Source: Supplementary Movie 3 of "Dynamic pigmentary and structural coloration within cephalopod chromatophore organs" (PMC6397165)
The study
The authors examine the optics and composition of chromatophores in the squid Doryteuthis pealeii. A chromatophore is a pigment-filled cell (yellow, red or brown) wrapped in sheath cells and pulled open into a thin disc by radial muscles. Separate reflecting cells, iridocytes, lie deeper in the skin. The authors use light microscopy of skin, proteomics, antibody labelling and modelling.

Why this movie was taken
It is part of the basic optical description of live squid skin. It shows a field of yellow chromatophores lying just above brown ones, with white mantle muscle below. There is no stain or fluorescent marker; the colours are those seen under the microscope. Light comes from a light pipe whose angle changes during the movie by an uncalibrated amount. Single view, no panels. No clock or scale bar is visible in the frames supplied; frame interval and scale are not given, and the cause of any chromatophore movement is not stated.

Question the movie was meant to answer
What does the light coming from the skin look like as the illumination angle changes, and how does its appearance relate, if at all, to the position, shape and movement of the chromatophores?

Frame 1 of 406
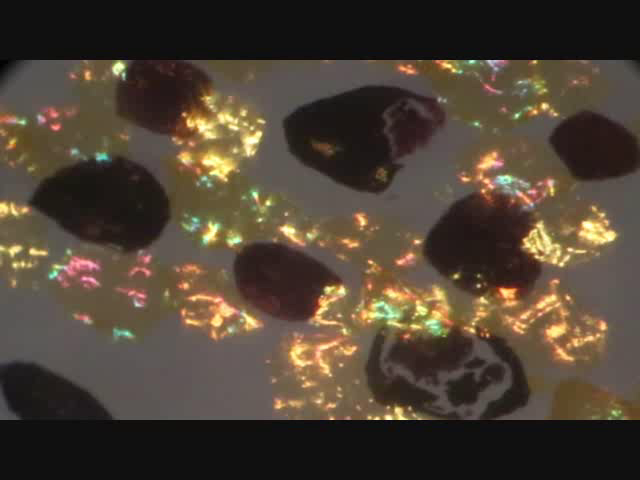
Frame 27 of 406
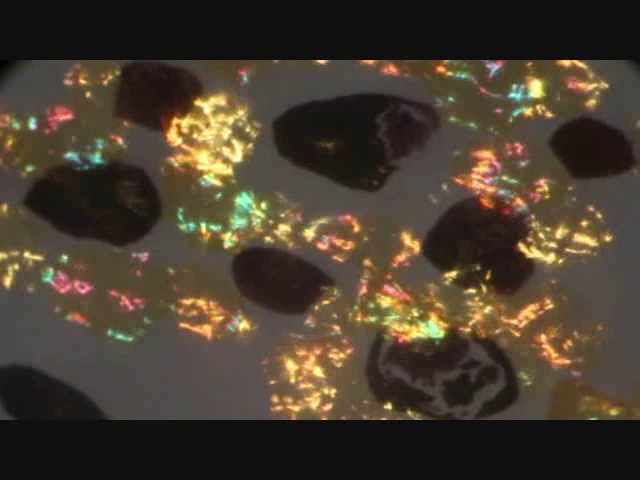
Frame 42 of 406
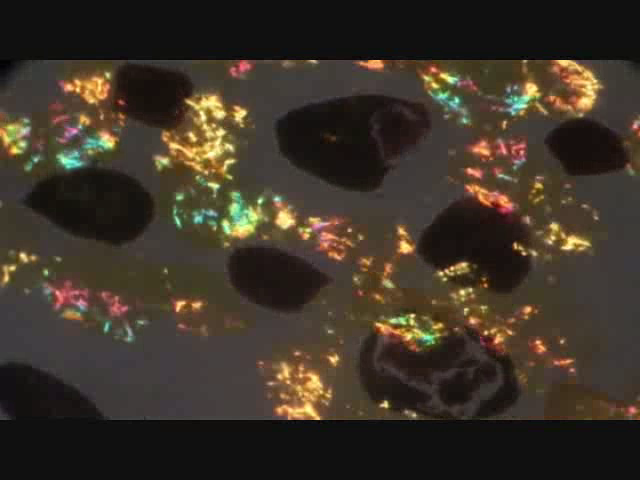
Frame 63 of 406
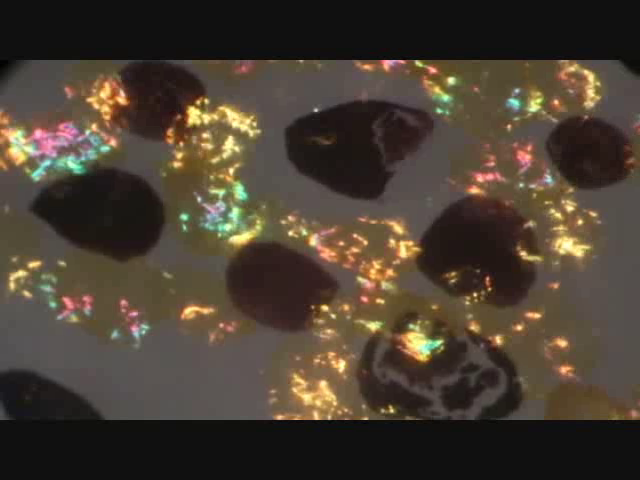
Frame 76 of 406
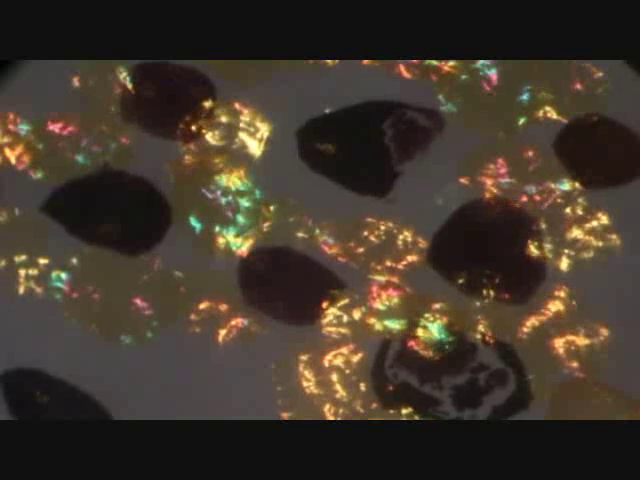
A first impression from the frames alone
Neighbouring yellow areas keep their own hue while brightness switches on and off. Seen: the area below the left oval is mainly pink with a green to blue-green margin, the one beside the upper-left cell is gold, and the area below that is largely green, at widely separated times (1, 27, 210, 297, 399). Some single spots do shift hue. Established: interference hue depends on layer spacing as well as angle. Inference: each organ may have its own typical layer spacing, perhaps set by age, stretch or reflectin state, with tilt mainly gating brightness. A consistent local tilt could mimic this.

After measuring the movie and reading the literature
Squid skin patches mostly keep their colour
In one clip of live squid skin, most glittering yellow areas (8 of 10 measured) keep a steady colour while their brightness comes and goes as the lamp moves, which the authors already say in the caption of this movie.

Nothing here measures cause: no lamp angle, spectrum, layer spacing, age or reflectin state is recorded for these cells, and expansion could not be separated from lamp angle.

What is seen. Yellow chromatophores glitter with structural colour. In one field of one movie, 8 of 10 hand-drawn areas varied by 10 degrees or less in mean hue while lit pixels fell from thousands to almost none. The pink area was mainly pink in 398 of 398 lit frames and the gold area mainly gold in 347 of 367. The 'largely green' area is the weak part of the first report: green led in only 75 of 363 frames, and gold usually dominated. Still, the three kept the same hue order in 336 of 348 frames in which all were lit. A grid laid down without regard to colour agrees: 38 of 56 small blocks were steady, and the two halves of the movie differed by about 3 degrees against 17 for shuffled blocks.

What speaks against a simple rule. The upper-left area changed widely and showed pink, cyan and orange together. In the dim period, median hue in nine of nine measurable areas was unchanged or shifted the same way, by up to 17 degrees, although white muscle did not redden. In five of ten areas hue rose with the number of lit pixels. Lighting therefore does not affect brightness alone.

What is inferred. Differently coloured facets shine together, and mirror-like facets seen by one microscope under one narrow lamp should share nearly the same angle. Tilt alone therefore fits poorly, and differences in layer thickness fit better. Movie 4's single cell holds several colour bands under a moving lamp, and one relaxing Movie 2 cell sweeps through hues. Both argue against one fixed spacing per organ and for thickness that varies across a cell and with its shape. Steady hue is not proof of weak angle dependence, because each facet is seen only near its mirror angle.

The finding is not new. The Movie 3 caption states it, and the Movie 4 caption proposes varying layer separation. The paper models colour from spacing and shows reflectin in sheath cells. The nearest other paper opened, on artificial reflectin films, shows the same physics. What is left is a count, the exceptions, and a disagreement: the main text cites Movies 2-4 for yellow-cell hue varying with angle, against the captions of Movies 3 and 4.

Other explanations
1. Tilt alone, equal spacing everywhere (about 20%). For: lamp angle uncalibrated; small systematic hue shifts in the dim epoch in 9 of 9 measurable areas. Against: pink, gold and yellow-green facets are lit in the same frame with order kept in 336 of 348; near-mirror facets under one narrow lamp should share nearly one angle (inference). A wide lamp cone or diffuse facets weakens this.
2. Yellow pigment filtering plus camera response as main cause (about 15%). For: gold highlights can clip; hue tracks lit-pixel number in five of ten areas (r at least 0.35). Against: pink and cyan occur over similarly yellow areas; clipping <=1.3% of the field in sampled frames.
3. Underlying iridocytes (about 5%). Against: sparkle lies on yellow areas; the authors separate iridophores by depth, size and timing. No marker tests this here.
4. Lasting organ-specific spacing set by age or reflectin (about 10%, as a component of the best explanation, so not added to the total). Unmeasured. The Movie 2 cell shows that hue follows momentary shape.

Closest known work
PMC6397165 (opened): same movie, same observation in its caption, nearly the same thickness idea. Left as new: only counts (8 of 10 areas; grid 38 of 56 blocks), the exceptions, and the note that captions and main text disagree. The per-organ lasting spacing is a conjecture, not a result.
PMC8285536 (opened): small blue shift from thin-film interference in artificial reflectin films from 20 to 70 deg. Same protein family and physics; not chromatophores.
PMC7138606 and PMC9832292 (not opened; abstracts): lamina or cortex thickness sets hue in butterfly scales and feathers. Same principle, other tissues.
Seven searches showed no per-chromatophore hue study.

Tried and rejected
- Tracking with wrong seeds failed; corrected in a check.
- 'All three named areas keep the stated hue' rejected: green leads in only 75 of 363 frames in the third.
- 'Every area is steady' rejected: 2 of 10 exceed 10 deg.
- 'One hue per organ' disfavoured.
- '76% of variance lies between areas' does not generalise: 33-77% by grid size.
- 'Exact spot keeps hue better than its area' is weak for unlike lighting (13 against 17 deg).
- Lamp colour change as cause of the dim-epoch red shift: white muscle does not redden.
- Positive control: hue of a box over the relaxing Movie 2 cell moves from 16 to 55 and back to 15 deg (frames 229-236), so the measure sees change; it understates the full sweep visible in a check.

